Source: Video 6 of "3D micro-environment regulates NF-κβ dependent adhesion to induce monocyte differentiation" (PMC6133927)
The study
The authors culture monocyte cells on glass or in liquid or gel surroundings, with or without chemical inducers such as PMA, and examine how attachment, signalling and differentiation are related.

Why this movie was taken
It belongs to a set comparing the cell base near the glass in control and PMA-treated cells. These are RAW 264.7 cells (mouse macrophage line), 1 h after seeding and PMA addition. Companion movies show untreated RAW cells at 0 h and 1 h. The method is reflection interference microscopy (RIM), 60x water objective with extra 1.5x magnification. It is greyscale: membrane closer to the glass appears darker through destructive interference. No fluorescent marker is described for this imaging. Single panel, 300 frames; the area outside the cells is uniform grey. Frame interval and scale are not given.

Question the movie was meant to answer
How does the closeness of the cell membrane to the glass vary across the cell base and over time in PMA-treated RAW cells?

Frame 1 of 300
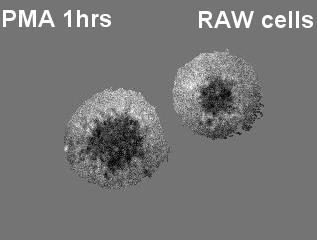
These are two RAW 264.7 macrophages settling on glass, and the movie follows the basal membrane where adhesion is decided. That membrane carries integrins, which couple through talin and other adaptors to cortical actin, while the glycocalyx and membrane undulations tend to hold the cell off the surface. PMA mimics diacylglycerol and activates protein kinase C; in other leukocytes this activates integrins from inside and remodels actin, favouring attachment and spreading. Without a label, contrast comes from the membrane-glass gap, darker meaning closer, although interference can repeat at larger gaps. The experiment asks where the base is held close and how stable that closeness is.

One hour after seeding with PMA, both cells have a roundish base with no dominant protrusion, so neither looks polarised. Each holds its membrane closest beneath the cell centre, in a dark, ragged patch, while a lighter surrounding zone probably sits higher. The larger cell has the broader patch, with small close spots reaching toward its margin. Its neighbour has a compact patch plus a second close zone along the margin away from the first cell, perhaps where its edge is attaching. The ragged borders suggest patchy contact, but one frame cannot separate stable adhesion from passing membrane fluctuation.

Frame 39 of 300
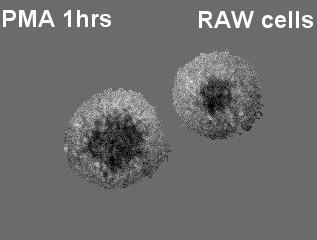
Both macrophages hold their central close zone in place while its border keeps rearranging, so the earlier uncertainty now leans toward a maintained contact area with a mobile edge. In the larger cell the dark core stays under the same part of the base but loses a little area at its rim, roughly 8%, and a light spot shows at its upper-right border around frames 10 to 20. The neighbour lifts a small spot on its core border facing the larger cell around frames 15 to 24 and settles it again, while the close spot below its core in the first frame fades into the lighter zone. From about frame 30 a small pocket inside its core, on the side away from the larger cell, also begins to lighten. Its close outer margin remains.

Probably, the core is held down by many bonds, perhaps integrins coupled to actin, while less tethered membrane at its rim is moved by thermal undulation and cortical activity. Weak adhesion or the cell's weight could also keep the core low; closeness alone does not identify integrin bonds. Each cell is shown inside a fixed cut-out outline, so whether PMA drives its edge outward cannot be judged here.

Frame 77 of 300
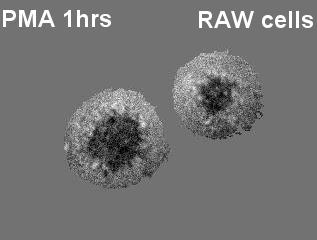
The neighbouring macrophage opens a small raised pocket inside its close core, on the side away from the larger cell. Membrane there was as close as the rest of the core in the opening frames; the pocket is most distinct at about frames 50 to 58, then partly closes and is a faint speck by 77. This shows that even a held core can lose close contact over a small area, probably where bonds are few or where a fold or vesicle holds the membrane up.

The larger cell keeps its core at the same size and position while its rim changes. A light spot stands at the core's upper-right border from about 40 to 55, and from about 62 a patch at its lower-left border begins to lighten beside two small close spots that stay down. Central closeness outlasts these rim changes, which fits membrane restrained by bonds or a stiff cortex, though passive settling could do the same.

Both cells also keep darker membrane along the same lower-right side. That may be peripheral attachment, but the shared direction makes a common cause, such as uneven illumination or tilt, plausible too, so the earlier suggestion that the neighbour's edge is attaching is weaker.

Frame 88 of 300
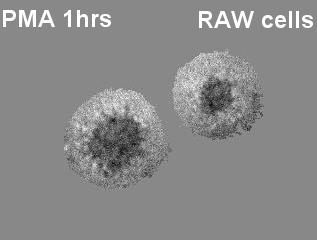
Both macrophages keep their central membrane close to the glass, and the lightening of the cores at frame 88 is not lift-off. The whole of each cell lightens together and the contrast between core and surrounding zone is nearly unchanged, as expected if the picture is rescaled frame by frame. The even grey outside the cells is a fill that follows the cells' own average, so it is not an independent reference. Each core keeps its position and extent.

The real change in height is local. At the larger cell's lower-left core border, the patch that was lightening is now a distinct raised spot, set against small close spots that stay down beside it. This sharp neighbouring contrast suggests tethered points with loose membrane bulging up between them, though a shallow fold or a small vesicle could look the same. Both cells' close zones along the lower-right margin hold, so edge contact does not weaken here.

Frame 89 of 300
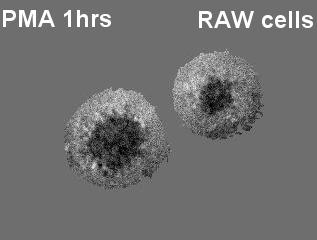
Both macrophages keep the same basal contact pattern over this single-frame step. Their cores look darker, but each cell darkens as a whole and the contrast between core and surrounding zone does not change, so this is the frame-by-frame brightness shift reversing and not membrane being pulled closer to the glass. Each core keeps its position and extent, which supports the earlier reading that its apparent lightening was not lift-off.

In the larger cell, the raised spot at the lower-left core border stays in place beside its small close spots, and the close patch at the lower-right margin is unchanged. The neighbour also keeps its close margin. Small differences along the core borders between these two frames are no larger than image noise allows. One step cannot show whether bonds, cortical stiffness or passive settling keep the centre low.

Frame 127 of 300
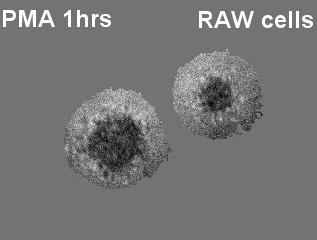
The larger macrophage holds a raised patch beside its core's lower-left border through this whole interval, next to small close spots that stay near the glass. Its persistence over about 40 frames suggests a stable local gap and not a passing undulation, perhaps a fold, a bond-poor site or a vesicle against the membrane. Elsewhere the core's border grows smoother, and the core regains the small area it lost in the opening frames, probably as loose rim membrane settles back. A light spot at its upper-right border is present around frame 105 and gone by about 120.

The neighbour keeps its core in place, and the small pocket inside it, on the side away from the larger cell, is mostly closed but still slightly lighter than the membrane around it. Both cells' close zones along the lower-right margin stay as dark relative to the rest of the base as before, so the margins show no sign of detaching. The active places are the core borders, where restrained and loose membrane probably meet.

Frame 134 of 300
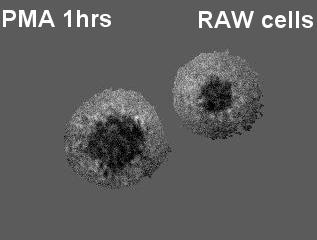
Both macrophages keep their basal contact pattern, and the general darkening is not membrane being drawn toward the glass, because each cell darkens as a whole, with frame 133 briefly brighter, while the contrast between core and surrounding zone is kept. Neither core clearly grows or shifts, so the centre stays restrained.

At the larger core's upper-right border a small light spot is present from about frame 129 and stays through 134, so it is a local rise that lasts several frames. It lies on the same stretch of border that lifted around frames 10 to 20, 40 to 55 and 105, which suggests that loosely held membrane rises there repeatedly. At the lower-left border the raised patch and the close spots beside it persist. The lower-right margins of both cells are unchanged.

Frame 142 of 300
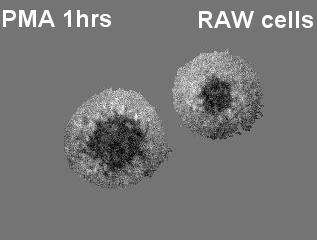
The larger macrophage lets the raised patch at its lower-left core border settle, so that by frame 142 it is little brighter than the zone around it. A bright spot at its outer margin on the side away from the neighbour also dims over these frames. Both changes are local, since the rest of the base keeps its contrast, and probably mean membrane coming down toward the glass, although interference alone cannot give the sign of a small height change.

The light spot at the larger core's upper-right border remains in nearly the same place throughout, smaller in some frames such as 137 and 141 but never lost. Its persistence suggests a small pocket of membrane held farther from the glass, perhaps where bonds are sparse or a membrane fold or thick glycocalyx keeps it up.

Both cells keep their central membrane close. The paler cores at frame 142 do not indicate lift-off, because each cell lightens as a whole. Both lower-right margins remain dark, so edge detachment is not supported.

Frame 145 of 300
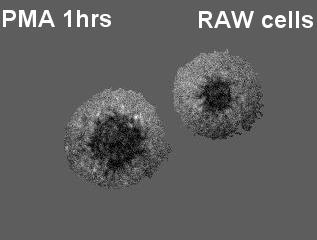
Both macrophages keep their central membrane close to the glass. The darker bases at frame 145 do not mean the membrane has been drawn down, because each cell darkens as a whole and neither core clearly grows or shifts.

At the larger core's upper-right border, the raised pocket stays in place and stands out more strongly from frame 143, even as the overall intensity falls. Its smaller size in some earlier frames was therefore not the membrane settling for good. A second light spot just inside the core is clear from 143 to 145, so close contact is also lost a short way in from the border. This pattern fits a persistent gap in tight contact with a fluctuating edge, probably where bonds are sparse or a fold holds the membrane up, though interference cannot distinguish these.

Short close projections along the core borders still change, within the usual flicker, and the lower-right margins remain dark.

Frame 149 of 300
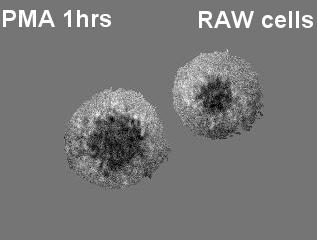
The larger macrophage's raised membrane is no longer confined to a small pocket: it now forms a narrow strip down the side of the core facing its neighbour. The light spot at the upper-right border lengthens along that edge from about frame 146, and by 149 the strip is as clear as the original spot. A uniform brightness shift would not create this local shape. I described a pocket staying in place; it now looks more like a gap whose extent can change along the core's border within a few frames. Probably a few bonds released there or a shallow membrane fold shifted, though a small height change near an interference maximum could look similar.

The core beside the strip stays close apart from small light specks just inside it, so the rise does not spread far inward. The neighbour's core is more ragged on the side facing the larger cell, where short close projections reach into the lighter zone. Its lower-right margin and that of the larger cell stay close.

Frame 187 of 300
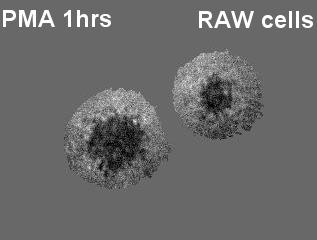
The larger macrophage does not extend the raised strip beside its core. By frame 155 the strip is no longer distinct, so the lengthening gap I described at 149 was a reversible rise. Light streaks still notch that border around 158 to 169, and by 187 a compact light spot stands slightly deeper into the core while the membrane just outside it is less bright. The same stretch of border therefore keeps losing close contact, at slightly different points, probably because bonds are sparse there or a shallow fold shifts in and out.

The neighbour changes on both sides of its core. It loses its ragged projections facing the larger cell by about frame 160, as loosely held rim membrane probably lifts. From about 160 it also reopens the raised pocket inside the core, on the side away from the larger cell, which is distinct by 187. Its closest zone shrinks by roughly a tenth, while the rest of the core stays down. A pocket returning to the same place suggests a fixed weak point in contact. The lower-right margins are unchanged.

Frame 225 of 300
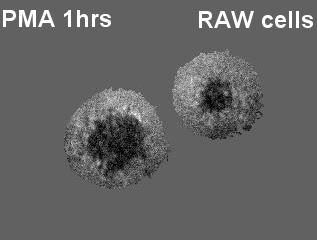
The larger macrophage now holds its core close up to a sharper boundary on the side facing its neighbour. The raised spot seen there at 187 gives way to close membrane after about frame 200, and from about 215 a bright strip lies just outside the core. The site I described as repeatedly losing contact therefore looks more like a border that shifts in and out. A dark core directly against bright membrane suggests a steeper rise from the glass, probably where a well-tethered or stiff region meets loose membrane. On the opposite lower side, small separate close spots are strongest around 190 to 210 and fade by 225, so this is local exchange and not clear growth of the core. The bright spot at the cell's far margin, dimming since about 130, has nearly disappeared.

The neighbour keeps the raised pocket inside its core open throughout. On the opposite core border, facing the larger cell, it raises a bright spot that peaks around 195 to 215 and then weakens, much like the larger cell's own border spot. Its lower-right margin stays patchily close, as it has been from the start.

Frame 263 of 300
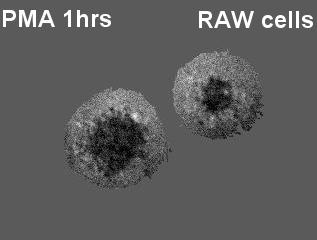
The larger macrophage keeps its core close to the glass while the raised membrane beside it changes shape and height. The strip along the border facing its neighbour is brightest around frames 230 to 235, weakens but stays elongated through about 250, then by 257 to 263 contracts to a compact, very bright spot at the upper-right border. Membrane with the highest gap therefore keeps returning to this site, which supports a local weak point in contact more than the freely shifting border I proposed at 225. Sparse bonds or a persistent fold could hold it up. Small close spots scatter just above the core by 263, probably brief touches by loose membrane.

The neighbour keeps the raised pocket inside its core, on the side away from the larger cell, throughout, so this gap is now stable over tens of frames. The membrane immediately around it stays close, which suggests a small gap enclosed by firm contact. Its lower-right margin remains patchily close without a clear change.

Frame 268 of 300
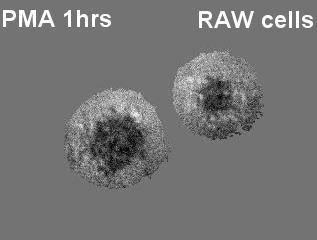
Both macrophages keep their central membrane held close to the glass. The cores look paler by frame 268, but each cell lightens as a whole and neither core changes position or clearly shrinks, so this is not lift-off.

At the larger core's upper-right border, the raised spot remains at the same site and by 266 to 268 lengthens slightly along the edge facing the neighbour, while its peak weakens. A uniform brightness shift would not change its shape, so the weak point in contact probably widens again a little, as it has before, through release of a few bonds or movement of a shallow fold. The scattered close spots above this core become harder to see, which fits brief touches by loose membrane.

The neighbour keeps its raised pocket, as bright relative to the core as before. Farther out on the same side, between core and margin, a short light streak begins to show, perhaps another narrow strip of membrane lifting. Its lower-right margin is still patchily close.

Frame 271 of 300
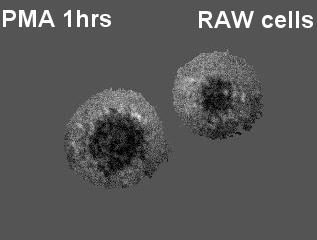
Both macrophages keep their central membrane close to the glass. Their darker bases do not show tighter binding, because each cell darkens as a whole at frame 269 and again at 271, and neither core clearly grows or shifts.

The larger cell still holds the raised strip at its core's upper-right border, though everything around it darkens, which supports a real local gap there. A second light spot farther along the upper border stands out at 269 and has mostly faded by 271, probably a brief rise of loose membrane. Its lower-right close patch is unchanged.

The neighbour keeps its raised pocket, on the side of its core away from the larger cell. The short light streak between that side of the core and the margin is clearer at 269 to 271, so the membrane there is probably raised along a narrow line parallel to the core's edge. A fold lying beside the firm contact could give this shape, but the frames cannot show its height.

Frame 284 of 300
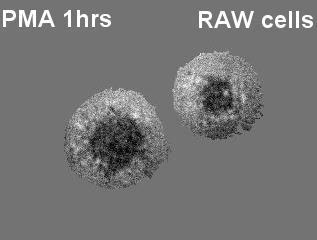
Both macrophages keep a close central contact while membrane around it continues to change height. The paler bases at frame 284 are not lift-off, because each cell lightens as a whole and neither core shifts or clearly shrinks.

In the larger cell, the raised strip at the core's upper-right border contracts to a compact spot by 275 to 277. The spot is among the brightest points on either base at 277, with close membrane lying directly against it through 279, so the gap is real and narrow there. The darkness of the rest of that frame is probably partly a result, since such a bright point compresses the display. The spot is weaker and more diffuse by 284. This repeated cycle at one site fits a local weak point, probably with few bonds or a shallow fold that shifts.

The neighbour keeps both its raised pocket and the light streak beyond it on the same side. A lighter band below its core is slightly clearer by 284, so membrane there may have lifted a little between two held regions.

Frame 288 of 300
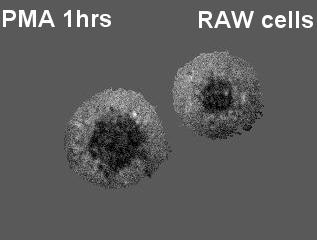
The larger macrophage again narrows the raised membrane beside its core, while both cells keep their centres close to the glass. The diffuse strip at the upper-right border is smaller by frame 285, lengthens slightly along the edge facing the neighbour at 287, and is a bright, compact spot at 288. Its shape and its contrast with the membrane beside it change while the rest of the base keeps its pattern, so overall brightness does not explain it. The site stays fixed while its extent changes within a few frames, which fits a local gap where flanking membrane touches down and lifts, probably because bonds are few or a shallow fold shifts.

The neighbour keeps the light streak on the side away from the larger cell. Its raised pocket is distinct to 287 and weaker at 288, though one frame cannot show that it is closing. The lighter band below its core is mottled and less distinct by 288, so the lift I suggested there at 284 was brief, if real. The darker cores do not show tighter binding, because each cell darkens as a whole.

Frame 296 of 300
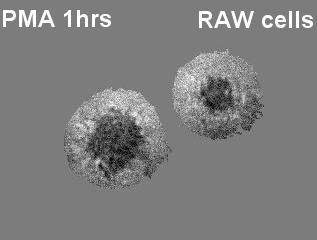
The larger macrophage's raised membrane shifts and lengthens along the side of the core facing its neighbour, while both centres stay close to the glass. The compact spot of frame 288 is joined at 289 by a second one farther down that border, the brighter of the two by 291. They form a short strip by 292 to 293 that becomes more diffuse by 295. I said at 288 that the site stays fixed; the highest gap can actually move a short way along this border. That fits a shallow fold sliding, or neighbouring bonds releasing and re-forming in turn, and the frames cannot separate these. At the lower-left of the same core, a light notch clear from about 292 sets off a close projection, probably a small local lift.

The neighbour's raised pocket weakens steadily from about 288 and by 296 is only a faint light area in the core, so membrane there has probably settled most of the way back toward the glass. The light streak beyond it stays. The lower-right margin remains patchily close. The paler cores at 296 are not lift-off, because each cell lightens as a whole.

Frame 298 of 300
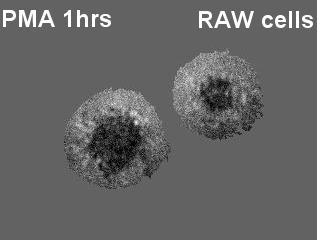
The larger macrophage again resolves the raised membrane on the side of its core facing the neighbour into two spots. The strip is continuous at frame 297. By 298 it has separated into an upper spot and a compact one farther down, set directly against close membrane. Two peaks along one border fit neighbouring weak points in contact, or a shallow fold with two crests, and the frames cannot separate these.

At the lower-left of the same core, the light notch shrinks by 298 and the projection beside it is less sharply set off, so that lift was brief, probably loose membrane settling again.

The neighbour's raised pocket stays faint, so its partial closure has lasted beyond the overall brightness changes, while the light streak farther out on that side remains. Other light specks in its core are within the usual flicker. The darker cores do not show tighter binding, because each cell darkens as a whole, and central contact remains steady.

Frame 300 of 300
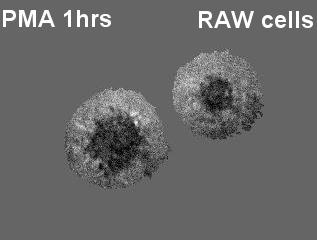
Both macrophages end the movie with their central membrane still close to the glass and local height changes around it. In the larger cell, the two raised spots beside the core stay in place over these frames. At the core's lower-left, a small close spot is set apart by lighter membrane at 300, so the notch that shrank at 298 has probably partly reopened.

The neighbour's core looks rounder by 300 as its raised pocket stays faint. The pocket has been fading since about 288, so this is a partial closure and not only an effect of brightness. Its lower-right margin stays patchily close.

Across the movie, each core keeps its place and nearly its whole area. Closeness changes most at the core borders and in the raised zone beside them, less within the cores, and least at the margins, which are patchy but steady. This fits a restrained centre flanked by loosely held membrane, though intensity near the dark minimum also responds weakly to height. Whether integrin bonds, cortical stiffness or settling holds the centre remains open. The fixed outlines cannot show spreading. In the untreated companion at 1 h, one of three cells keeps a similar dark centre, so PMA is not required for it.

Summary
Each RAW 264.7 macrophage meets the glass through basal membrane in which adhesion bonds and cortical stiffness compete with undulation and a repelling glycocalyx. No frame interval is given, so times are frame numbers. From 1 to 300, both cells keep a dark central zone, probably the membrane nearest the glass, inside a lighter, higher zone. The zone covers about 27% of the larger cell's base and 12% of the neighbour's, and neither core moves far or splits.

Membrane at and around the cores is less settled. In the larger cell, raised membrane along the core border facing its neighbour shows as a spot at about 10 to 20, 40 to 55, 105 and 129 to 145, lengthens (146 to 152), returns slightly deeper by 187, lies outside the core as a strip from about 215, and peaks near 232, 262 and 277 before ending as two spots. A second patch at its lower-left border rises at about 62 to 80 and settles by 142. The neighbour opens a pocket inside its core (30 to 58), partly closes it, reopens it from about 160, holds it to about 287 and then lets it fade. Shared brightness swings are frame-by-frame rescaling, not height changes.

The outlines are a fixed cut-out filled outside with even grey, so the movie cannot show whether either cell spreads.

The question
The movie answers this partly. Across the base, membrane is closest under the centre, higher around it, and close again in patches along the lower-right margin (frames 1, 127, 187, 271, 300). Over time, the core's extent is steady (within about 10%), though the neighbour's core contains a pocket that opens and closes. Core borders and the zone beside them vary most, within a few frames (143 to 155, 284 to 300) and over tens of frames (62 to 142, 160 to 287). The margins vary least, although one bright spot at the larger cell's far margin dims between about 130 and 220.

Absolute height is not resolved: interference repeats with gap (in HeLa cells intensity rises only to about 100 nm, then oscillates, PMC10787898), display scaling changes each frame, and scale and frame interval are missing. The untreated 1 h companion has one cell of three with an equally persistent dark centre, one close almost throughout and one without a clear core, so cell-to-cell variety exceeds what two cells can attribute to PMA. Closeness alone does not prove integrin adhesion.

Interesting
1. Both cells repeatedly raise membrane at preferred sites: the larger at its core border facing the neighbour, the neighbour at its core border facing the larger cell (15 to 24, 195 to 215) and in the pocket inside its core. These could be bond-poor sites, shallow folds or endocytic or ruffling sites. I am fairly confident they recur, but unsure of the cause. Dual-wavelength RIM with integrin, actin and membrane labels would separate these.

2. Both cores persist while their borders shift, perhaps because bonds or a stiff cortex restrain the centre; settling or the nucleus pressing down could do the same. In the companion movie of a PMA-treated RAW cell with paxillin-GFP, paxillin spots crowd near the edge and are scattered under the middle, with no central disc, which gives no support to a core built of dense paxillin adhesions, though that is another cell. Imaging paxillin and RIM together, then blocking integrin or actin, would test this.

3. Both cells have closer membrane toward the same lower-right side and lighter membrane on the upper side. This could mean attached edges, but several cells in the untreated companions also share a gradient, in a different direction, so tilt or uneven illumination is plausible. Rotating the sample and imaging a flat reference would decide; uncut images would also show whether the edges spread.

